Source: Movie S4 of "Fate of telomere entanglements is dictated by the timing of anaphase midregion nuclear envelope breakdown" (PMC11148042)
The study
The authors work with fission yeast (Schizosaccharomyces pombe) lacking the telomere protein Taz1. Replication forks stall at telomeres in these cells, and telomeres can become entangled and stretch between the separating chromosomes in mitosis. taz1Δ cells die at 20 °C or below but grow at 32 °C. The authors ask how the nuclear envelope (NE) affects what becomes of the entanglements.

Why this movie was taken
It is the fourth of four example films following the NE and the entanglements together in live, mitotically dividing taz1Δ cells kept at 32 °C. Green: GFP-Bqt4, an inner NE protein used to mark the NE (an extra copy; the native gene is unmodified). Red: Rad11-mCherry, a subunit of RPA, which binds single-stranded DNA; RPA bridges between separating chromatin masses serve as a marker of entanglements. One panel, 17 frames, probably maximum-intensity projections of a focal stack. No clock is printed and the interval for this film is not clearly stated. The white scale bar is probably 5 µm (the paper's default), but it is unlabelled.

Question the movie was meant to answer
How do the NE and RPA signals between the dividing nuclei change over time, and how are their changes timed relative to each other?

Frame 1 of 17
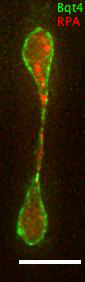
Fission yeast divides its nucleus by closed mitosis: an intranuclear spindle elongates inside an intact NE, drawing it into a dumbbell whose daughters share a thin membrane bridge. In other work, this bridge is opened locally at its midzone as nuclear pore complexes there are dismantled, exposing the spindle to the cytoplasm so that it can disassemble (PMC11228871). Without Taz1, forks stall at telomeres, and strand invasion between stalled telomeres of different chromosomes entangles them (PMC11228871), so the separating chromatin masses can stay tied together. RPA coats the exposed single-stranded DNA, so Rad11-mCherry reports where such DNA lies, while GFP-Bqt4 outlines the inner NE. The film asks whether the NE bridge changes before, with or after the RPA inside it.

This nucleus is already in late anaphase: Bqt4 encloses two teardrop-shaped daughters, tapering into a long, narrow bridge that still appears continuous, though dimmer near its middle. The spindle, unlabelled here, has presumably done the stretching. RPA is asymmetric. One daughter holds several bright foci, strung into its tapering neck and ending in a strong focus at the bridge entrance, whereas the other has mostly diffuse RPA. A weaker, elongated RPA stretch lies within the bridge, with dimmer signal between it and the neck focus. This is probably an unresolved entanglement pulled out between the chromatin masses, still enclosed by NE, although part of it may be unbound RPA filling the bridge.

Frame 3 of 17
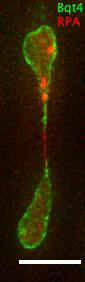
The NE bridge is losing Bqt4 at its midzone, and the RPA inside it dims but persists as a thread. Bqt4 is already weak along the middle of the bridge in frame 2, and by frame 3 it stops short on either side of a gap about 2.7 µm long (if the bar is 5 µm), spanned by a thin, faint RPA strand. This fits local NE opening at the midzone, although Bqt4 could instead be leaving a membrane that is still there. As Bqt4 weakens, RPA per length of midzone falls by roughly a third while the daughters' far ends stay put, so extra stretching does not explain it. Unbound RPA may be escaping from the bridge, leaving what is bound to stretched single-stranded DNA. So far, then, the NE change comes with a partial fall in bridge RPA but before loss of the RPA link.

In the RPA-rich daughter, the string of foci resolves into two bright ones in the neck, with a third beside the NE. This suggests entangled DNA is held near the bridge entrance, probably under tension. Diffuse RPA drops by about a fifth in both nuclei, from leakage, redistribution or bleaching.

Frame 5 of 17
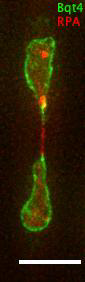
The two daughter nuclei are now drawing back toward each other, probably because the spindle has disassembled and no longer pushes them apart. Their far ends come about 2.4 µm closer (if the bar is 5 µm), and the RPA thread between the bridge-entrance focus and the other daughter's tip shortens over both steps, from about 5 to 3.7 µm. Recoil of stretched envelope or of the entangled DNA could supply the pull. Without a tubulin marker, spindle loss is inferred.

RPA still spans the Bqt4-free midzone, so the entanglement has outlasted the envelope change. The thread is brighter than in frame 3 while its total RPA does not rise, fitting relaxation of stretched DNA that packs the same bound RPA closer together. In the RPA-rich daughter, the Bqt4 stalk shortens and fades. The two neck foci, separate in frame 4, merge into one at the constricted bridge entrance, overlapping Bqt4, suggesting entangled DNA gathering where the envelope narrows. The third focus now lies deeper inside the nucleus, away from the envelope. The other daughter, stretched into a long taper in frame 4, rounds at its far end and leaves a Bqt4-lined tube toward the thread, as though its chromatin were falling back from the bridge.

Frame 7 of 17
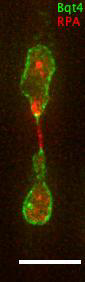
The daughters keep recoiling, and the RPA bridge shortens with them rather than snapping. Their far ends close by roughly another 1.2 µm (if the bar is 5 µm). The thread between the bridge-entrance focus and the other daughter's envelope tip shrinks from nearly 4 to about 2.5 µm, becoming thicker and brighter. Its total RPA stays nearly the same although it is now about half its frame 3 length, so relaxing DNA that compacts its RPA explains the brightening better than added RPA. The DNA still links the nuclei across a gap without Bqt4, well after the envelope changed.

In the RPA-rich daughter, the tapered neck becomes a blunter end, with the RPA cluster broadening inside it and a small Bqt4-RPA spot at its tip. Entangled DNA is perhaps being drawn back in, while the thread stays anchored there. The other daughter rounds up, but a waist pinches between its body and a Bqt4-lined stub attached to the thread. Chromatin may be withdrawing from that stub, leaving excess envelope behind. Diffuse RPA brightens in the body, mostly because the body contracts around it, with a small net gain that would fit re-import. The RPA-rich daughter shows no such rise yet.

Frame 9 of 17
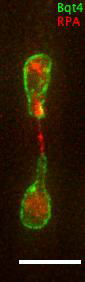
The RPA bridge is thinning beside the RPA-rich daughter, well after Bqt4 left the midzone. In frame 8 the thread still reached that daughter's tip, which kept a short Bqt4 tail. By frame 9 the tail is gone and only very faint RPA spans about 1 µm there (if the bar is 5 µm), while a brighter segment stays attached to the other daughter's stub. The thread has lost no RPA overall, so this looks like local thinning or an early step of release, rather than RPA simply falling off; one frame cannot show separation.

Recoil has almost stopped: the far ends are only about 0.3 µm closer than in frame 7, and the Bqt4-free gap has reopened from about 1.9 to 2.7 µm as the RPA-rich daughter's tip retracts. The thread is therefore being lengthened again, from about 2.6 to 3.2 µm. That daughter, tapered in frame 8, now has a broad, blunt end, with its RPA cluster against Bqt4 on one side, perhaps held near the envelope. Its diffuse RPA, low since frame 4, rises by roughly 40%. Part of this comes from a smaller nucleus, but re-import or RPA moving off the cluster could add to it. In the other daughter, the waist opens into a narrow tube, so it was not a progressing pinch-off, and diffuse RPA holds steady.

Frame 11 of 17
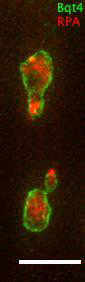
The RPA bridge is lost by frame 11, about eight frames after the midzone lost Bqt4. The sharpest change comes between frames 9 and 10: the bright thread collapses, and a compact RPA focus appears at the tip of the other daughter's stub, holding perhaps half of the thread's RPA. This looks like DNA released toward the RPA-rich side and recoiling onto the stub. A very faint strand still joins that focus to the RPA cluster, which protrudes beyond the RPA-rich daughter's Bqt4 rim as if still pulled, so release was not complete. In frame 11 no strand is detectable, and the RPA ends lie about 4 µm apart (if the bar is 5 µm), up from roughly 2.5 µm. The stub shortens and swings sideways while the far ends stay put, which favours mechanical release by breakage or resolution over mere RPA loss, although an RPA-free DNA link would be invisible.

RPA-bound DNA remains on both sides. In the RPA-rich daughter the cluster lies mostly back inside a Bqt4-lined neck. The other daughter's stub becomes a small lobe on a tight constriction, with RPA inside and a focus at its tip, perhaps not fully enclosed. Pinch-off is therefore possible again. Diffuse RPA rises in both nuclei by frame 11, fitting re-import into largely sealed envelopes.

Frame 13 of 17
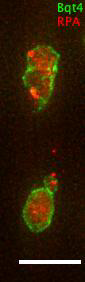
The two nuclei stay separated, and the RPA-rich daughter is reabsorbing its neck. The parallel-sided neck of frame 11 turns into a taper: the envelope around the RPA cluster widens from about 1.4 to 2 µm (if the bar is 5 µm), the cluster moves about 0.8 µm closer to the far end, and only a narrow Bqt4 tip is left beyond it. Bqt4 now forms an uneven outline with bands across the nucleus, probably slack envelope folding as tension is lost. The RPA cluster ends up at a break in the Bqt4 rim, so single-stranded DNA persists and may not be fully enclosed. A second RPA focus sits against the envelope on the far side, where it has been since frame 11, so damaged DNA is not confined to the former bridge.

In the other daughter, the lobe settles against the main body without visibly detaching, so pinch-off is unproven. Its tip focus splits in frame 12, and by frame 13 RPA lies both within the lobe and just outside it. A tiny new focus sits about 2 µm out in the gap. This could be a DNA fragment, favouring breakage, or part of a strand too faint to see, which would make my frame 11 call of complete loss premature; a one-frame imaging artefact is also possible.

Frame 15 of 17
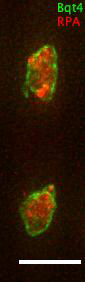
Both daughters are tidying up their envelopes after separation, and no RPA link returns. The lone focus in the gap is gone by frame 14, so my frame 11 call of bridge loss holds, though one frame's appearance cannot distinguish a DNA fragment from part of a strand.

In the RPA-rich daughter, a Bqt4 tail about 1 µm long (if the bar is 5 µm) projects beyond the RPA cluster in frame 14, then lies along the nuclear side in frame 15. It carries no visible RPA, so it is probably leftover bridge membrane released from tension. The internal Bqt4 bands fade as the outline smooths. The cluster persists at the bridge-facing end, where the rim remains faint or open, so single-stranded DNA has outlasted separation.

In the other daughter, the lobe still carries two foci in frame 14, but shrinks by frame 15 to a small Bqt4-RPA tip, while RPA brightens in the adjoining nucleus. This favours reabsorption over pinch-off, although loss of the outer focus is possible.

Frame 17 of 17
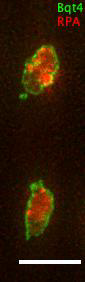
The RPA-rich daughter now appears to have closed its envelope around the remaining RPA-bound DNA. Bqt4 runs faintly across the bridge-facing end in frame 16 and forms a nearly complete outline by frame 17, although a projection cannot prove sealing. The RPA cluster moves from that end to the nuclear side, where Bqt4 overlaps its outer edge. Its persistence suggests unrepaired single-stranded DNA, perhaps held at the envelope. The RPA-free tail condenses into a bright Bqt4 knob beside the nucleus, probably leftover bridge membrane, though detachment is uncertain.

In the other daughter, the lobe swells again in frame 16, so frame 15 did not show steady reabsorption of its membrane. It then crumples into a Bqt4 knob with little RPA, next to a small focus inside the rim. DNA has probably withdrawn, leaving slack envelope. The opposite end of this nucleus is drawn into a Bqt4-lined point, perhaps by cytoplasmic microtubules.

Diffuse RPA is now brighter in both nuclei than in frame 1, so its early fall was not simply bleaching. No RPA link returns. Bqt4 loss at the midzone thus preceded RPA-bridge loss by about eight frames, so envelope opening may permit resolution or breakage, but did not immediately sever the link.

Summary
Fission yeast keeps its NE during mitosis, so the elongating spindle draws the nucleus into two daughters joined by a thin membrane bridge. In this taz1Δ cell, RPA-coated DNA, probably an entanglement between telomeres of different chromosomes, spans that bridge. No clock is shown, so times are frame numbers.

In frame 1, Bqt4 lines an apparently continuous bridge. The midzone loses Bqt4 in frames 2–3, probably by local NE opening, and bridge RPA falls by about a third but persists as a thread. From about frame 4 to frame 7 the daughters recoil toward each other, probably after spindle disassembly. The thread halves in length and brightens while its total RPA stays nearly constant, as though stretched DNA were relaxing. In frame 9 it lengthens slightly and thins near the RPA-rich daughter. By frame 10 it has collapsed to a focus on the other daughter's stub plus a barely visible strand, and it is undetectable in frame 11. An isolated RPA spot lies in the gap in frame 13 and is gone by frame 14. By frame 17, Bqt4 outlines both nuclei almost completely, while RPA foci remain, so separation did not clear all the single-stranded DNA.

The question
Bqt4 disappears from the midzone first, and RPA bridging ends about eight frames later. Bqt4 weakens in frame 2 and leaves a clear gap by frame 3. RPA still crosses the gap in frames 5 and 7, thins at one end in frame 9, collapses in frame 10 and is lost by frame 11, with only the brief spot of frame 13 afterwards. The same order appears in the paper's other three example films. The movie answers the order clearly for this cell, but the timing only partly, because the frame interval is unknown. It does not show that NE opening causes bridge loss, whether the DNA resolved or broke, or whether an RPA-free link remained. Bqt4 loss is also not direct proof of membrane rupture.

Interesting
1. Diffuse RPA falls in both nuclei as the midzone loses Bqt4, then recovers: from about frame 5 in the RPA-poor daughter and frame 8 in the RPA-rich one, while the thread still spans the gap. Nuclei may leak and then reseal around DNA passing through them, one before the other. Confidence is moderate for the fall and recovery but low for resealing, since nuclear shrinkage accounts for part of the rise. Test with an NLS-tagged fluorescent reporter, a luminal membrane marker and an ESCRT-III marker or mutant.

2. RPA is unequal from frame 1, and one daughter keeps a large cluster through frame 17, when Bqt4 overlaps its edge. One side may inherit more damaged telomeric DNA, perhaps held at the envelope. I am confident of the asymmetry, less so of its cause. Test with telomere and Rad52 markers, following many cells into the next cycle.

3. The thread's RPA collapses onto one daughter in frame 10, and an RPA spot appears alone in the gap in frame 13. The collapse suggests release nearer the RPA-rich side, and the spot could be a DNA fragment left outside the nuclei, part of a faint strand or an artefact. Confidence is moderate for the collapse and low for the spot, as it is seen in one frame. Test with faster volumetric imaging, a DNA or histone marker and a telomere probe.

